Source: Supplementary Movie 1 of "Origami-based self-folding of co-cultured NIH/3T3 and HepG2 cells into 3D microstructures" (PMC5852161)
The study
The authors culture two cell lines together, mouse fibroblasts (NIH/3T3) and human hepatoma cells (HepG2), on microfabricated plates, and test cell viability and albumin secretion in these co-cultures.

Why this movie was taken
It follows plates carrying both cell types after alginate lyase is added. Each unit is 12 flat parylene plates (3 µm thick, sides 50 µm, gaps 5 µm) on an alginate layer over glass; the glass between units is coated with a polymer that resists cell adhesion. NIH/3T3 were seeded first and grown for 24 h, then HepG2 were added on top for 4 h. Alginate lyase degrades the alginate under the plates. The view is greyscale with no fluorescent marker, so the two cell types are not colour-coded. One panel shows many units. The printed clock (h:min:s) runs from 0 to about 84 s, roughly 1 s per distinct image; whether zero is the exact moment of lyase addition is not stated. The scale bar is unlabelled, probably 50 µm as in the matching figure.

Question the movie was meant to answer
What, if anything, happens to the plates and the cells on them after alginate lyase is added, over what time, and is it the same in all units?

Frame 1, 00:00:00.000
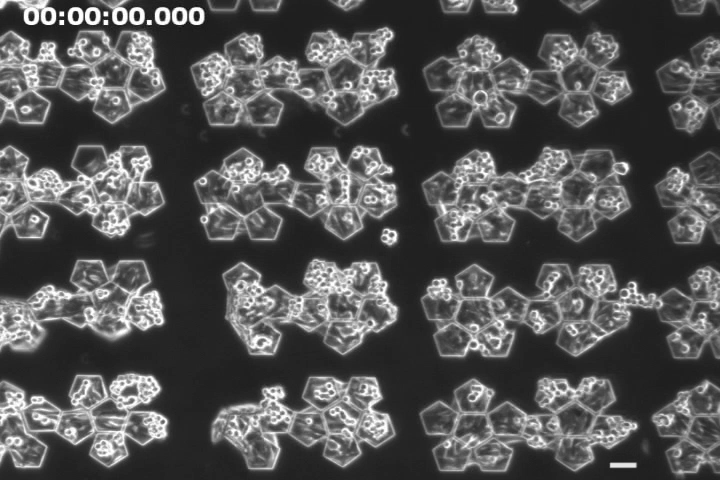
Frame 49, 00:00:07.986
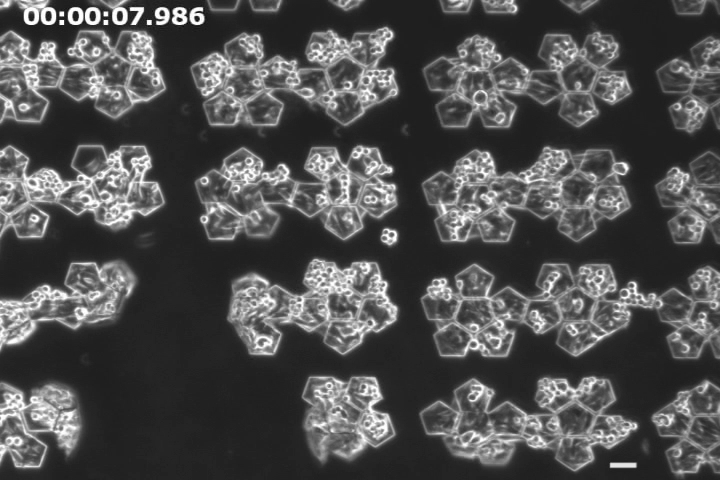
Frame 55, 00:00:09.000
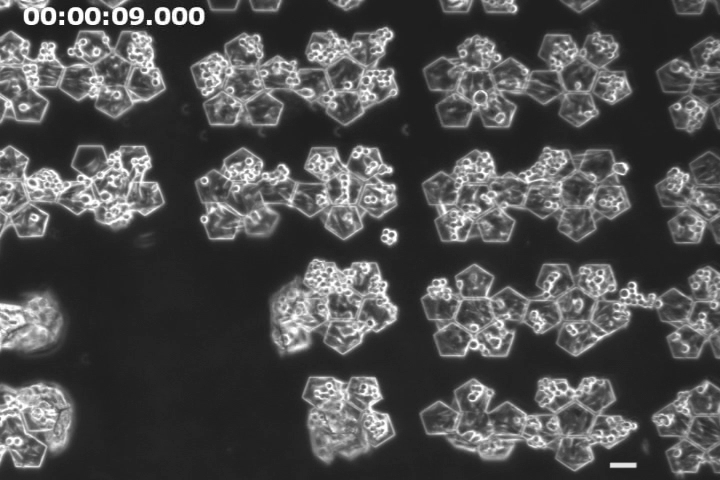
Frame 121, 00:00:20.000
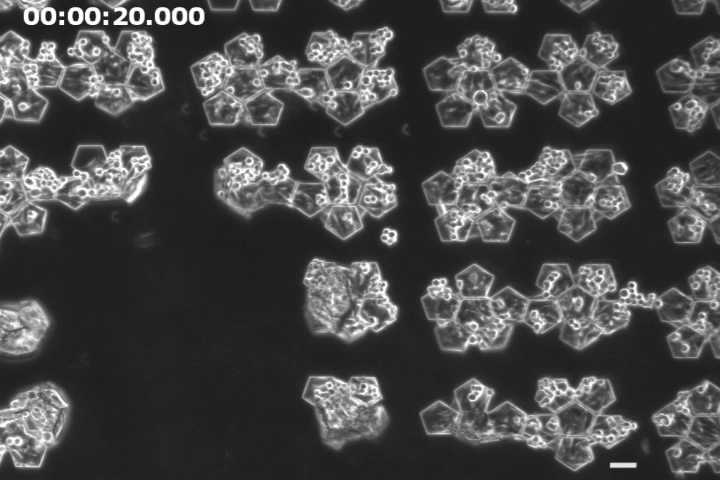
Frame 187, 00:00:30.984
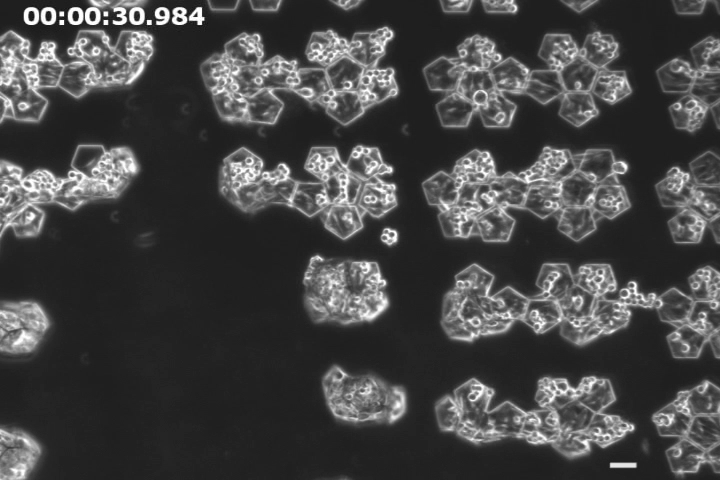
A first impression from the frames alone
Folding direction points to a release focus: nets swing away from one lower corridor. Frames: all eight fully visible units swing the left half over the right. So do the leftmost top-row unit and, apparently, the two lower right-edge units, whose visible left halves leave view. Only the three lower units of the first column swing the other way, right half over left. The two groups face each other across the lower corridor between columns one and two, where plates are already curled at 0 s. The notes describe a general spread from the lower left. This two-sided pattern instead suggests that release began near that corridor and reached the corridor-facing half of each net first. Inference: lyase arrived there first, or the alginate was thinner or already partly degraded there. Which half becomes the moving cup and which the base may thus be set by enzyme arrival, not by the cells. A single sideways flow would not readily explain opposite swings in the same second.

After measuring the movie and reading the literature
Plate sets fold in release order, no focus
When the layer under cell-covered plates is digested, the half that moves first was the half that swung over in all eight fully visible sets, but only four cropped sets at one edge could test a reversal, and release sweeps up the field rather than spreading from one visible spot.

Fibroblasts stretched across the gaps pull on every plate, but a plate can move only once the alginate beneath it lets go. Does the pattern of letting go decide which half of a 12-plate net becomes the lid?

What could not be tested comes first. Neither the enzyme nor the alginate is visible, the first releases precede the movie, lyase was not added from another side, and the paper's second movie shows finished structures. Cause is therefore inferred throughout.

The first reader's description holds. Eight of eight complete units swing left over right; three of four first-column units swing right over left. I timed each plate's departure from its starting image. In eight of eight complete units the half that moved first was the one that swung; in column 1 it was two of four, with one against and one tie. The eight share one order and one direction, so they are not independent. Comparing right-first with left-first units gives p = 0.055.

The reversal of order is better supported than its consequence. At equal height, the left plate led in six of six informative units in columns 2-3, and the right in two of two in column 1. With unit means removed, the left-right gradient is positive in columns 2-3 and negative in column 1, and stays so when any row is dropped and when cell brightness is allowed for. The column 1 evidence is modest: likelihood ratio about 6, four cropped units.

The proposed focus is not supported. Release runs bottom to top in every column. A circular front at the lower corridor fits worse than a straight one (AIC 690 vs 666), though some resamples favour it. A wedge near the corridor gains 5 AIC over the plane but predicts left-out units slightly worse.

Two results count against a simple reading. In column 1 row 1 the right half curls at 21 s, yet the left swings over it at 41 s, while two upper right plates are still down. A rule based on stuck plates explains that unit but scores no better overall. And cell load is a live rival: in seven of eight complete units the half with fewer bright cells swings, nine of twelve overall, and brighter plates let go later across the field, though not consistently within columns.

The paper text says only that folding is simultaneous and within 2 min, and Figs 1, 2, 3 and 6 show no order. The nearest paper, the original cell origami work, already freed chosen plates and saw them pulled over their neighbours. What remains is a modest, single-field case: ordered release, reversed at one edge.

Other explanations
1. Planar sweep from lower left plus local scatter. For: best leave-one-unit-out score of the physically sensible fronts (344.9). A quadratic front from a point outside the field at lower left also fits (AIC 662.5). Against: predicts left-first in column 1, where the gradient is negative (likelihood ratio 6.5, about p = 0.01, 4 cropped units). 45%.
2. Cell load. For: in 7 of 8 complete units the half with fewer bright (rounded-cell) pixels swings; in column 1 it is 2 of 4, so 9 of 12 overall. Over all plates brighter plates let go later (likelihood ratio 12.6). Against: the first-tilt rule does better in complete units (8/8); brightness has no consistent effect within columns (0.0, 12.1, 2.0; negative in column 3); the left-right gradients remain after allowing for it (-11.7, +26.8, +16.9). Brightness is only a proxy for HepG2. Main cause 20%, contributor more likely.
3. Net asymmetry with a bottom-up front (left half has two low leaves). For: bottom-first everywhere, upper right plates often last. Against: same-height pairs differ 6/6, and the same net gives the opposite gradient in column 1. Contributor; 10% as sole cause.
4. Fluid flow. Against: opposite swings about 1-2 s apart in neighbouring units, and the loose cluster stays put; flow itself was not measured. 5%.
5. Image artefact. Under 2%: cluster shift below 1 px.
These are not exclusive, so the percentages do not sum to 100.

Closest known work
PMC3521028 (opened, passages only), nearest: original cell origami. A plate edge is pushed to trigger detachment, and the detached plate is pulled by cell traction onto the other; plates can be released selectively. Same: what is freed moves. Differs: manual trigger on gelatin; the passages give no release map over an array.
PMC7174313 (opened, passages only): 3T3 sheets on a degradable gel detach from one side or from the outer edge depending on cysteine dose. Same: detachment pattern and folding are linked. Differs: continuous sheets, no plates.
PMC6710780, PMC13274700: search openings only, not opened.
Left as new: an array-wide release order with a weakly supported left-right reversal at one edge of one field.

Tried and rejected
Point focus in the lower corridor: worse than planar by 15-24 AIC. 'First half to tilt always swings': 10 of 12, fails in column 1 row 1, tie in row 3 (its left half was already curled at 0 s, yet the right swung). 'Half with more stuck plates is base': no better, also 10 of 12. A free radial front scored best in one leave-one-out run (333.3), but with a negative speed and a centre running to infinity; with the speed kept positive and the centre bounded it scored 348.2 with the centre at the bound far below left, in effect a plane. One run printed nothing and was redone. One early onset (column 1 row 1, 6 s) is a slow shift, not a curl; set to 20 s, the sign holds. Limits: left halves of column 1 mostly off-screen (2 plates timed of 6), correlation can drop from cell pull before release, tilts at 0 s were scored by eye, swing times were set by eye and used to censor plates, one field.

